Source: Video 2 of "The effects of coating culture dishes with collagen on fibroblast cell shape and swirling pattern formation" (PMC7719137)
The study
The authors grow normal human-skin fibroblasts (NB1RGB line) on uncoated dishes or dishes coated with collagen, and compare cell shape, movement, number and orientation. They also build a simple mathematical model of migrating cells.

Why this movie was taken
It is the collagen-coated time-lapse; a companion movie shows an uncoated control dish. The 35-mm glass-bottom dish was coated from a 10.0 µg/mL collagen type-I solution and seeded with 60,000 cells. Single panel, greyscale transmitted-light view; no fluorescent marker is described, so grey levels are optical contrast only. Images were taken every 15 min for 90 h in a temperature- and humidity-controlled microscope. The printed clock (top left) runs from 0h15m to 89h45m. Scale bar (bottom right) 500 µm. Many of the file's frames are repeats.

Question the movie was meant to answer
How do the fibroblasts on a collagen-coated surface look, move and arrange themselves over the culture period?

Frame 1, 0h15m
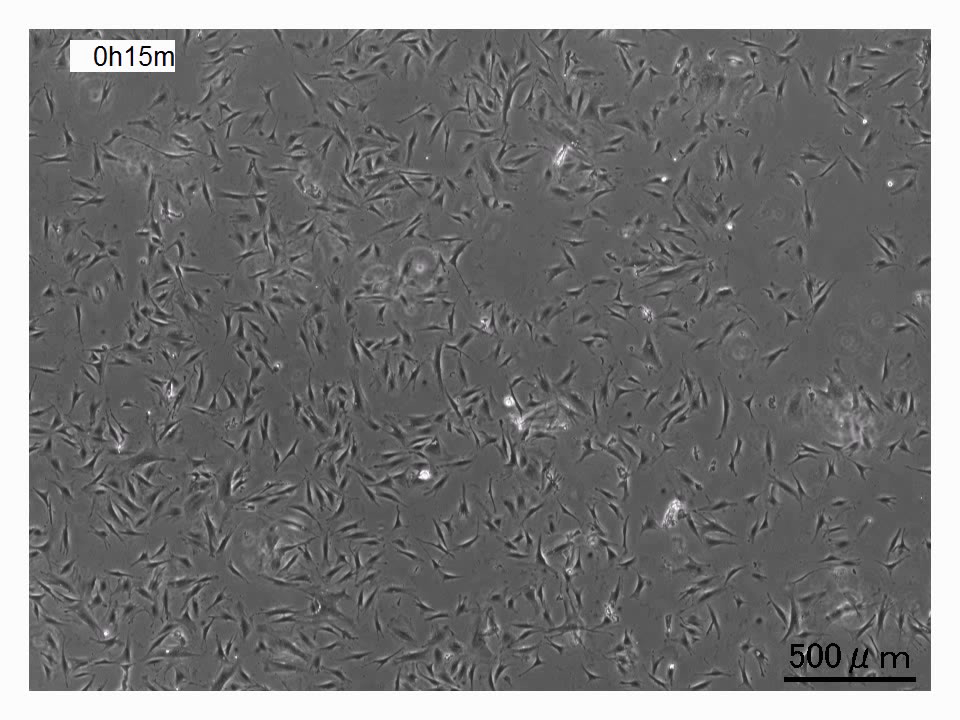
These are human skin fibroblasts, the cells that in dermis make and remodel the collagen matrix they crawl through. In other work, such cells grip collagen I through integrins such as α2β1. These link to actin at focal adhesions, so the cell can push out a leading edge, hold it, and pull its rear forward with myosin. As they divide and crowd, fibroblasts typically steer along one another's flanks and form aligned patches. The movie asks how this plays out on a collagen coat: how the cells are shaped, how they move, how many they become, and which way they point.

The population is already attached and spread but far from confluent. Most cells are slim spindles or three-pointed forms roughly 100 µm long, with drawn-out tips that suggest polarised, adherent cells, so the clock probably began well after seeding. Cells are unevenly distributed, with dense groups beside bare areas several hundred micrometres wide. A few neighbours lie parallel, but directions differ from group to group, so there is no field-wide order yet. The few round, bright cells could be dividing, loosely attached or dying, and the hazy clumps are probably out-of-focus aggregates or debris. One frame cannot show movement, but there is ample free surface to migrate into.

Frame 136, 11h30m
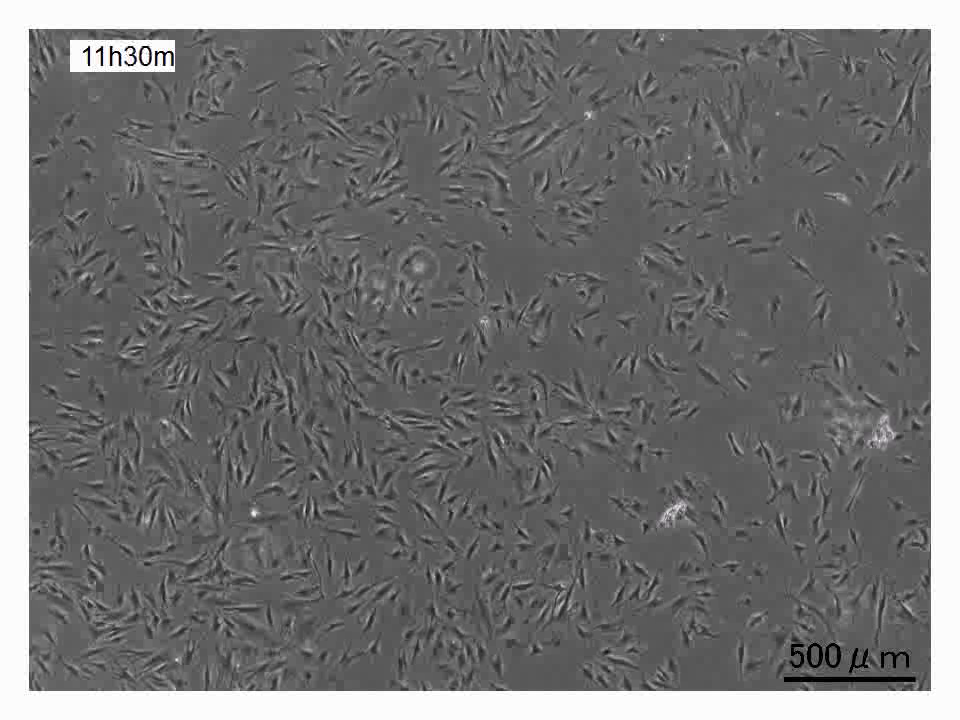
The fibroblasts are crawling and re-sorting themselves over the collagen rather than visibly filling the dish. The pattern of cells and gaps has been redrawn almost everywhere, while two bright clumps toward the sparse side have stayed in place, so the change is cell migration and not dish drift. Cells that can be followed from one image to the next cover roughly 20 µm in an hour and 30 to 50 µm net in four hours, so a cell takes several hours to move its own length. Probably each repeats the cycle of protrusion, integrin grip and rear release, turning as it meets neighbours.

More cells now lie flank to flank in small parallel sets and short streams, most clearly in the denser half. Neighbouring sets still point in different directions, so order is local. Colliding spindles probably rotate until their long axes match.

Bare areas persist, and cell number shows no obvious rise, as expected for less than a typical fibroblast doubling time. Several bright round cells and loose clumps have disappeared; they may have spread, finished dividing or floated off.

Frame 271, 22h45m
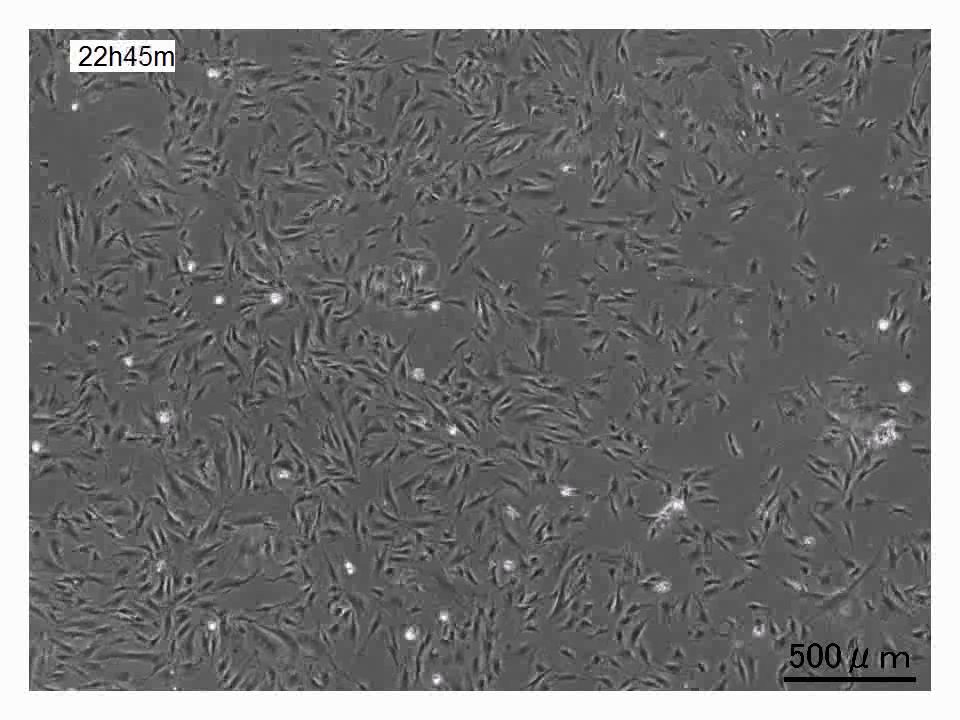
The fibroblasts have gone through a first wave of division while still migrating. Bright, rounded cells were almost absent until about 16 h, multiplied from about 17 h, reached roughly thirty near 21 h, and now number about twenty, scattered through both dense and sparse regions. Most stay bright in one place for only 15 to 30 min, and some can be followed through: one cell rounds by 19h00m, is two-lobed at 19h15m, and then gives way to flat, dark cells. That is mitotic rounding: in other work, the cell dismantles its focal adhesions on entering mitosis (PMC9106588), rounds up to divide, and its daughters respread. Some of the others could still be dying or detaching. The delayed onset suggests that many cells re-entered the cycle together after seeding, probably helped by adhesion and serum growth signals.

Cell number looks only about a fifth higher so far. Spindles have moved into parts of the central gaps, but the sparse side remains open. Parallel groups keep forming and being redrawn, with directions still differing between neighbouring patches, so migration has not yet produced lasting long-range order.

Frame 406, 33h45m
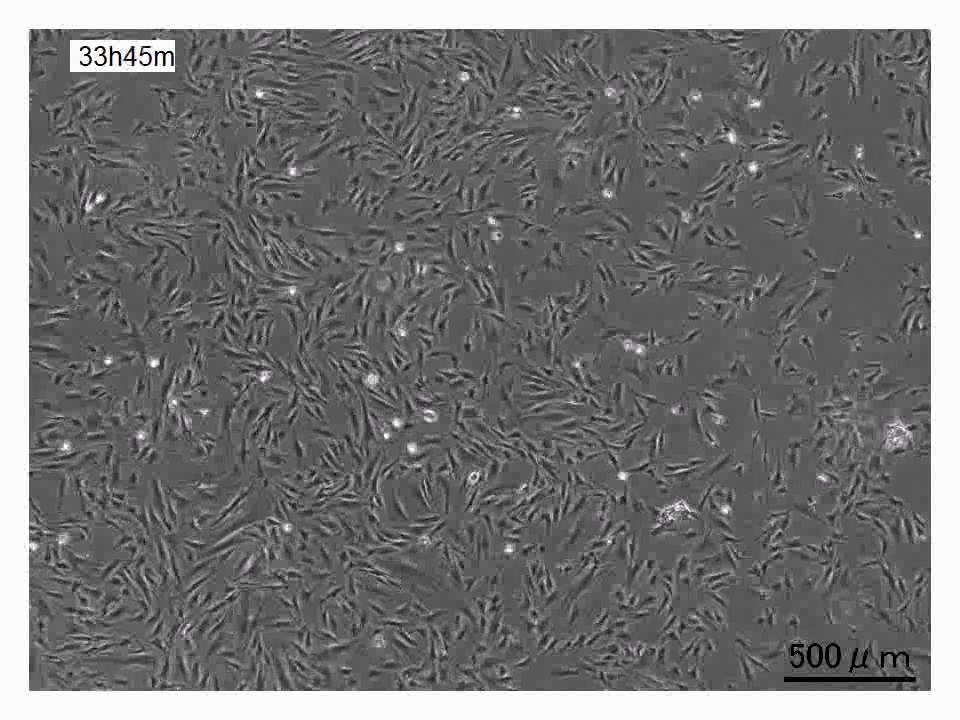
The fibroblasts are dividing in pulses rather than in one continuous wave. Bright round cells fell to about ten by 26 to 28 h, rose again from 30 h, and now number roughly forty, in dense and sparse regions alike. In the open areas whole divisions can be followed: one cell is round and already two-lobed at 23h15m, is two dark bodies by 23h30m, and by 24h00m its daughters are crawling apart in opposite directions. Several of the present round cells sit as touching pairs, as expected of daughters that have not yet respread, though some could be dying. Eleven hours is short for a human fibroblast cycle, so this pulse probably comes mostly from cells that entered the cycle later, not from the earlier daughters.

Cell density has risen by about a quarter. Spindles now occupy much of the bare patch at the upper left and parts of the central gaps, while the sparse side is still partly open. A curved, swirl-like group in the lower centre has kept its arrangement since about 26 to 28 h, probably because flanking neighbours limit turning, but elsewhere local directions are redrawn within a few hours much as before, so crowding is not yet stabilising the whole field. Neighbouring streams still point differently.

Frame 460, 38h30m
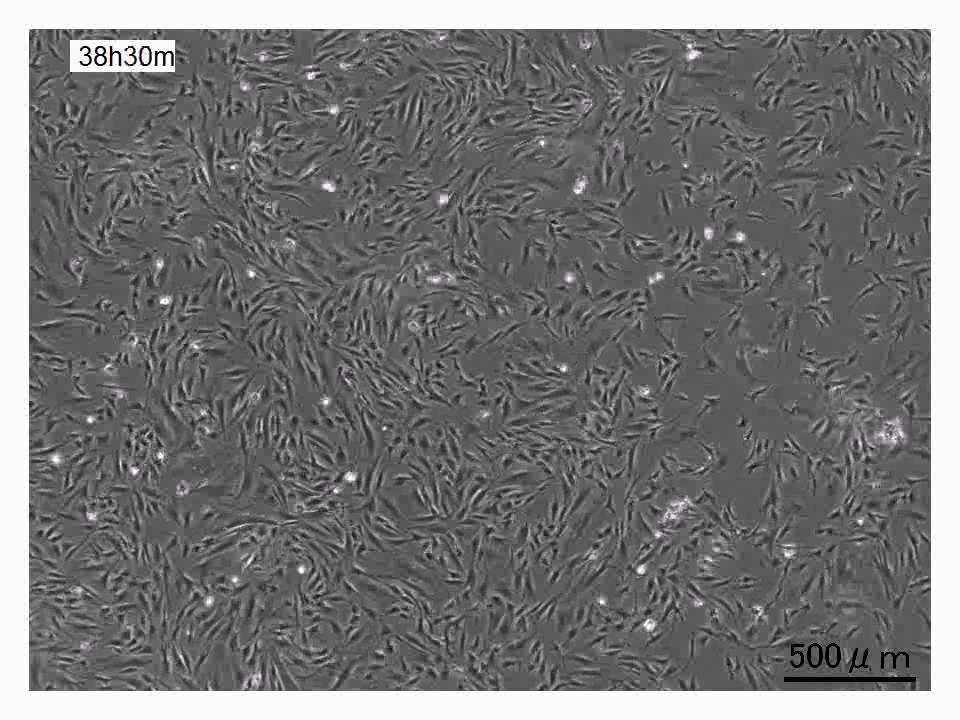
The fibroblasts keep dividing without a clear lull, so this looks like sustained proliferation rather than another brief pulse. Roughly forty bright round cells are present at most times, and nearly all occupy new positions within about an hour. That turnover fits mitotic rounding and respreading better than an accumulation of dying cells, though a few that stay bright and shrink in place for over an hour may be dying.

The daughters probably help crowd the denser half, while scattered spindles have entered the upper part of the sparse side. An open patch remains below them, so the cells do not yet form a continuous sheet.

Alignment is only partly stable. A diagonal stream in the upper left half keeps its direction throughout, but the lower-centre swirl has opened out and dissolved. Another whorl nearby was distinct at about 36 h and gone by 37h45m. Cells in a tight whorl must bend around a centre where directions conflict, so migration and division probably disrupt it more easily than a parallel stream.

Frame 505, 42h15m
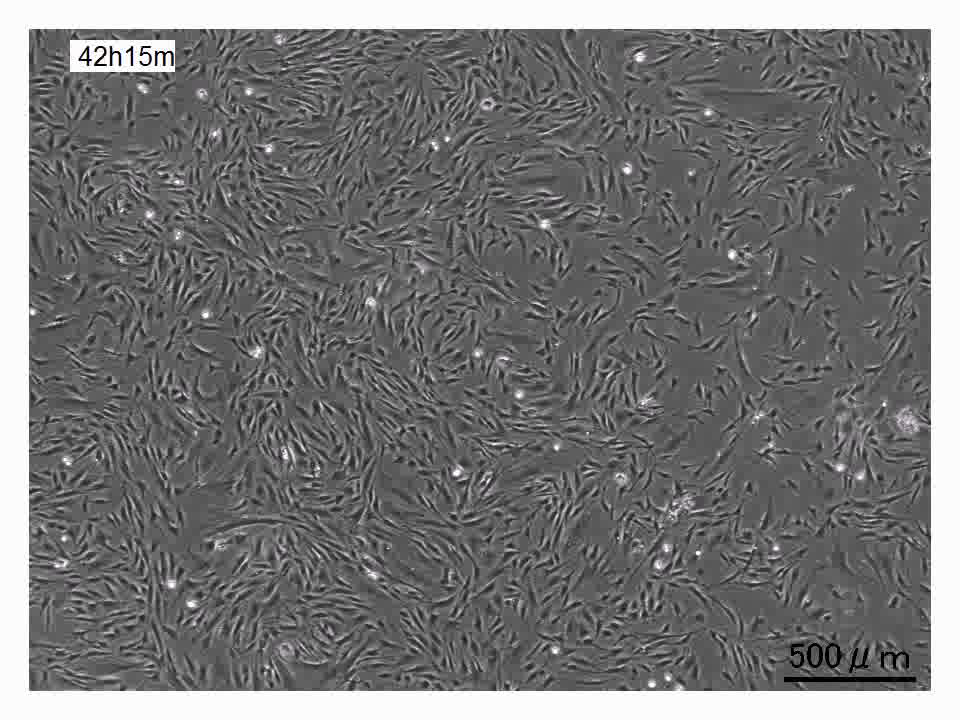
The fibroblasts are dividing at a roughly steady rate while their aligned neighbourhoods are rebuilt around them. About thirty-five to forty bright round cells are present throughout, mostly in new places from one hour to the next, which supports continued mitotic turnover.

Just right of the middle of the dense half, spindles begin to curve around a common centre at about 40 h, and by 41h30m they form a whorl that is still present now. Below it, cells that pointed in mixed directions now form a diagonal stream. Probably each cell turns to match its neighbours' flanks, and where streams of different direction meet, the mismatch is taken up by bending. The upper-left diagonal stream persists, as does an arch of elongated cells in the lower left, so curved order is not always short-lived, as my last note implied.

The sparse side remains open and its cells less ordered, consistent with alignment depending on contact.

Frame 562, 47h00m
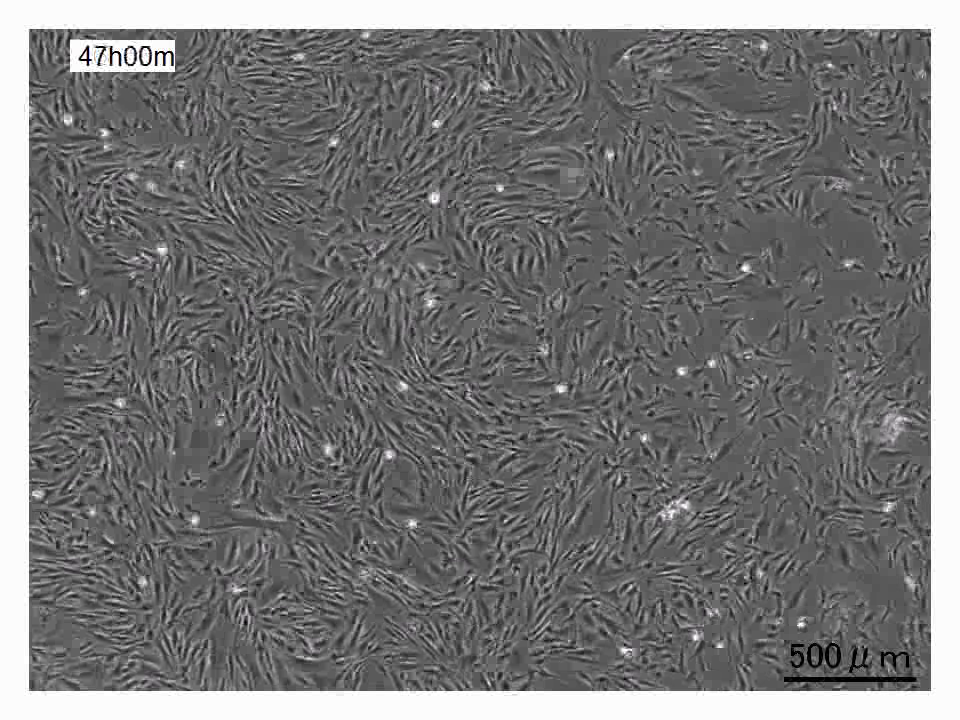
The fibroblasts are joining small parallel groups into longer streams as division continues. In the left-centre of the dense half, spindles that pointed in mixed directions become a steep, fan-like stream by about 45h30m. By 46h15m it lies beside a broad diagonal stream running down to the right. Neighbours probably reorient one another by contact, so that compatible groups merge.

Just above the centre, spindles have occupied a former gap and now curve around a common centre. Filling a space enclosed by differently directed streams probably forces this bending. The lower-left arch has meanwhile flattened into a nearly straight strand, so my last note overstated its durability: its cells stay bundled but their curvature relaxes.

Roughly thirty-five bright round cells keep appearing at changing positions, consistent with continuing mitosis. The sparse side is more populated but still has an open patch and mixed directions, so long-range order has not reached it.

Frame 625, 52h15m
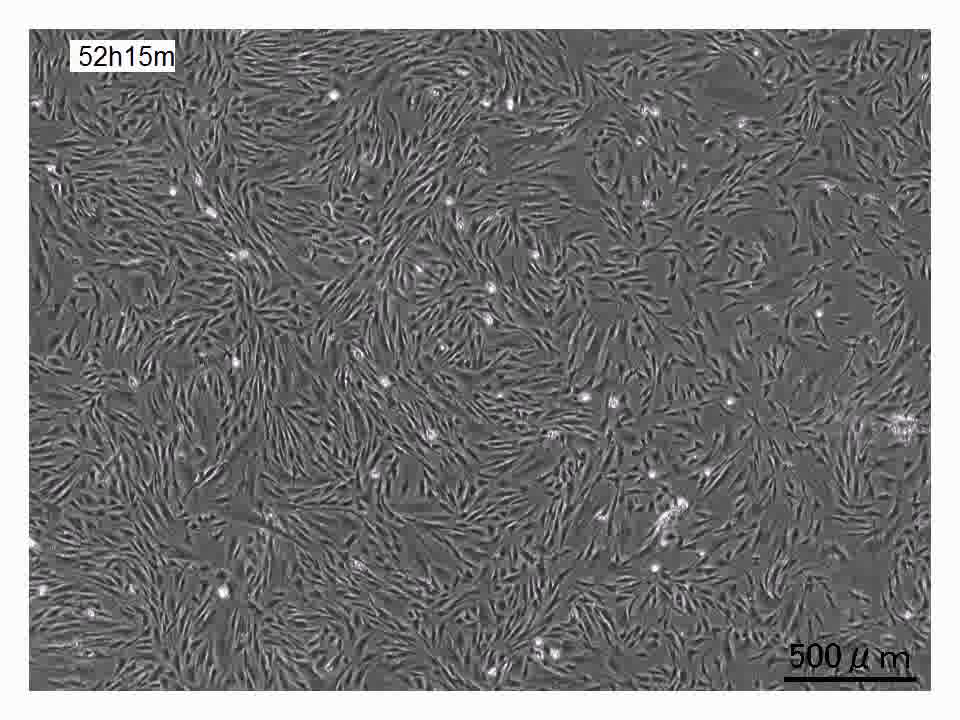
The fibroblasts are now closing the sparse side, and alignment follows as they fill it. Spindles have scattered into the open patch that persisted there, and the large bare area above it has shrunk to a smaller gap. Migration from the crowded edge and local division probably both contribute: about forty bright round cells still appear at changing places, including on this side.

Where these newcomers meet, short parallel sets appear, including a diagonal band near the top of the formerly sparse region. Cells nearer the remaining gaps still point in mixed directions. This strengthens the idea that contact, rather than the collagen coat alone, sets orientation.

In the dense half, the left-hand diagonal stream persists and meets an opposing, steep stream, with cells fanning out below. Just right of this junction, cells still curve around a common centre. Compatible groups probably merge while mismatched ones bend, so crowding lengthens streams without yet giving the whole field one direction.

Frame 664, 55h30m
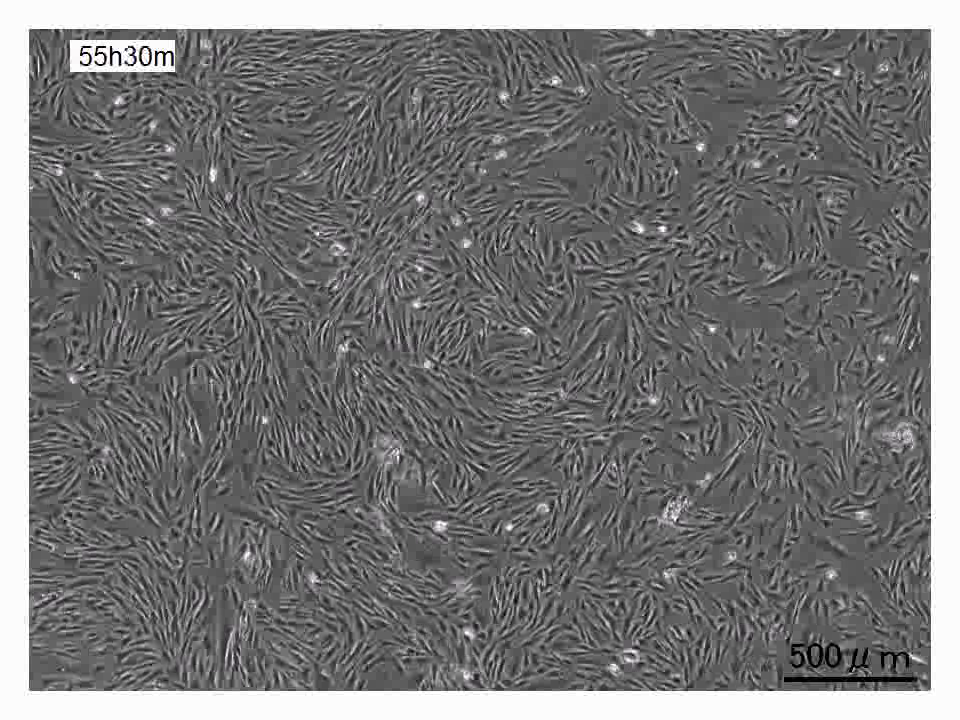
The fibroblasts are now holding their larger pattern in the crowded half while smaller groups adjust around it. The left-hand junction, where several streams meet in a star-like arrangement, stays in place throughout, as does the steep stream below it. In other work, elongated cells form such orientation defects where neighbouring directions cannot be reconciled. Here, crowding probably limits turning enough to keep one in place.

Below and to the right of the junction, fanned cells and a flatter stream now join in a U-shaped curve, which suggests contact alignment is bending mismatched groups into continuity. Near the centre, spindles form longer arcs around the whorl. Hazy clumps drift over the layer, probably loose cells or debris, since the streams beneath remain intact.

Bright round cells, now nearer fifty, keep changing places, consistent with continuing division. The sparse side gains small parallel sets but keeps several gaps, so my last note made its closure sound too steady: migrating cells rearrange spaces as well as fill them.

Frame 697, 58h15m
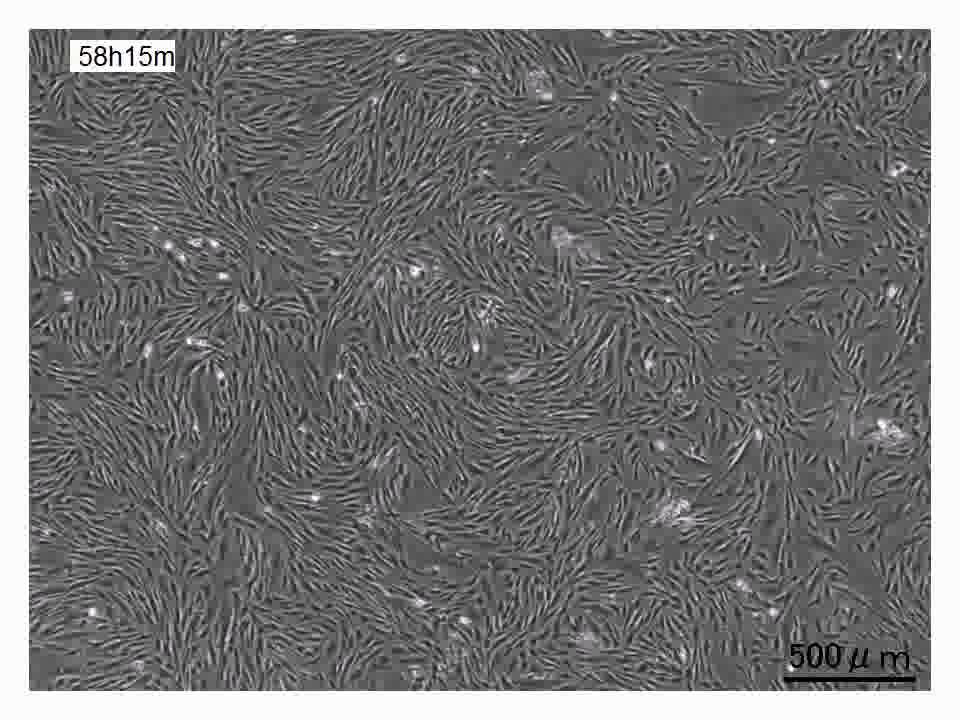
The fibroblasts are largely holding their pattern in the crowded half. The star-like junction, the steep stream below it and the central whorl all persist, probably because dense neighbours leave spindles little room to turn. Slow creep continues inside this framework. Cells bend around a small gap beside the U-shaped curve throughout the interval, and the gap widens somewhat rather than closing, so such a hole can steer its border cells without being filled.

Where the crowded half meets the sparse side, cells beside the whorl now form a flatter, more continuous band. Several gaps beyond it remain open.

About forty bright round cells still appear. About half remain in the same spot after 15 min and a fifth after 30 min, as they did when whole divisions could be followed in the sparse culture, so most still fit the fully rounded phase of mitosis. A tight cluster seen together at about 57h30m and largely gone by 58h15m is less expected of cells dividing independently, and may be loose cells resting on the layer.

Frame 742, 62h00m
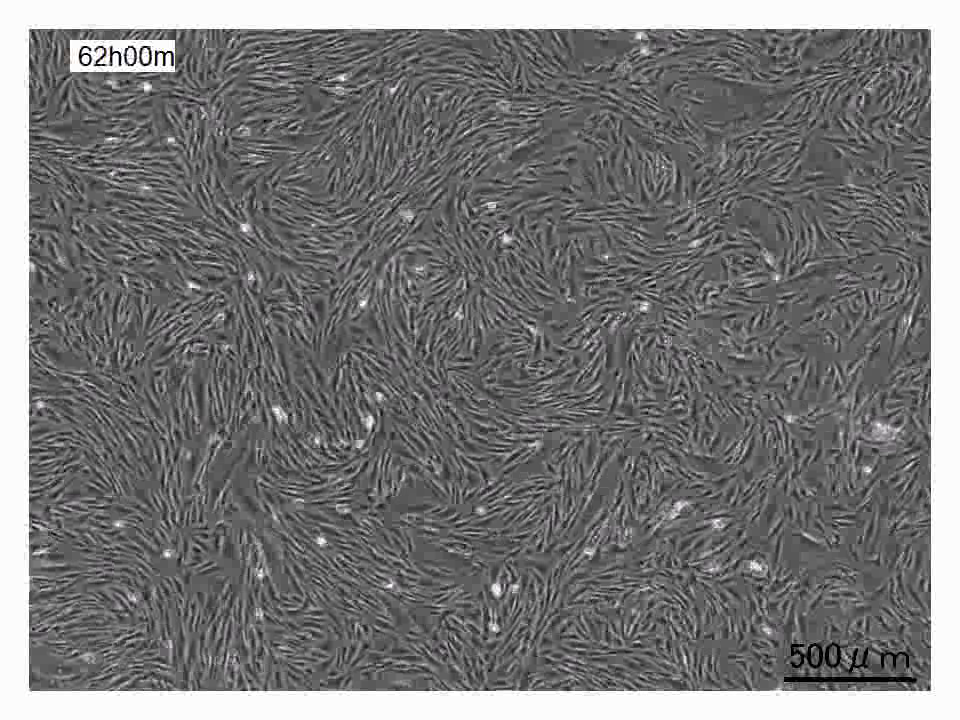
The fibroblasts are extending local alignment into the border between the crowded half and the formerly sparse side. Beside the central whorl, spindles that pointed in mixed directions have gathered by 61h30m into a compact curved group next to a short, steep stream. Below the flat band, others have drawn into a clearer diagonal stream. Added cells probably raise flank contact until neighbours must match directions or bend around one another.

The upper gaps on the sparse side are smaller and more crossed by spindles, while one farther down persists, with cells arching around its edge. In the crowded half, a slender gap within the lower steep stream stays open throughout at about the same size, so a hole can survive between packed, parallel flanks. The small gap beside the U-shaped curve also remains.

Roughly forty to forty-five bright round cells are present at any time, fitting continued division, perhaps mixed with some loose or dying cells.

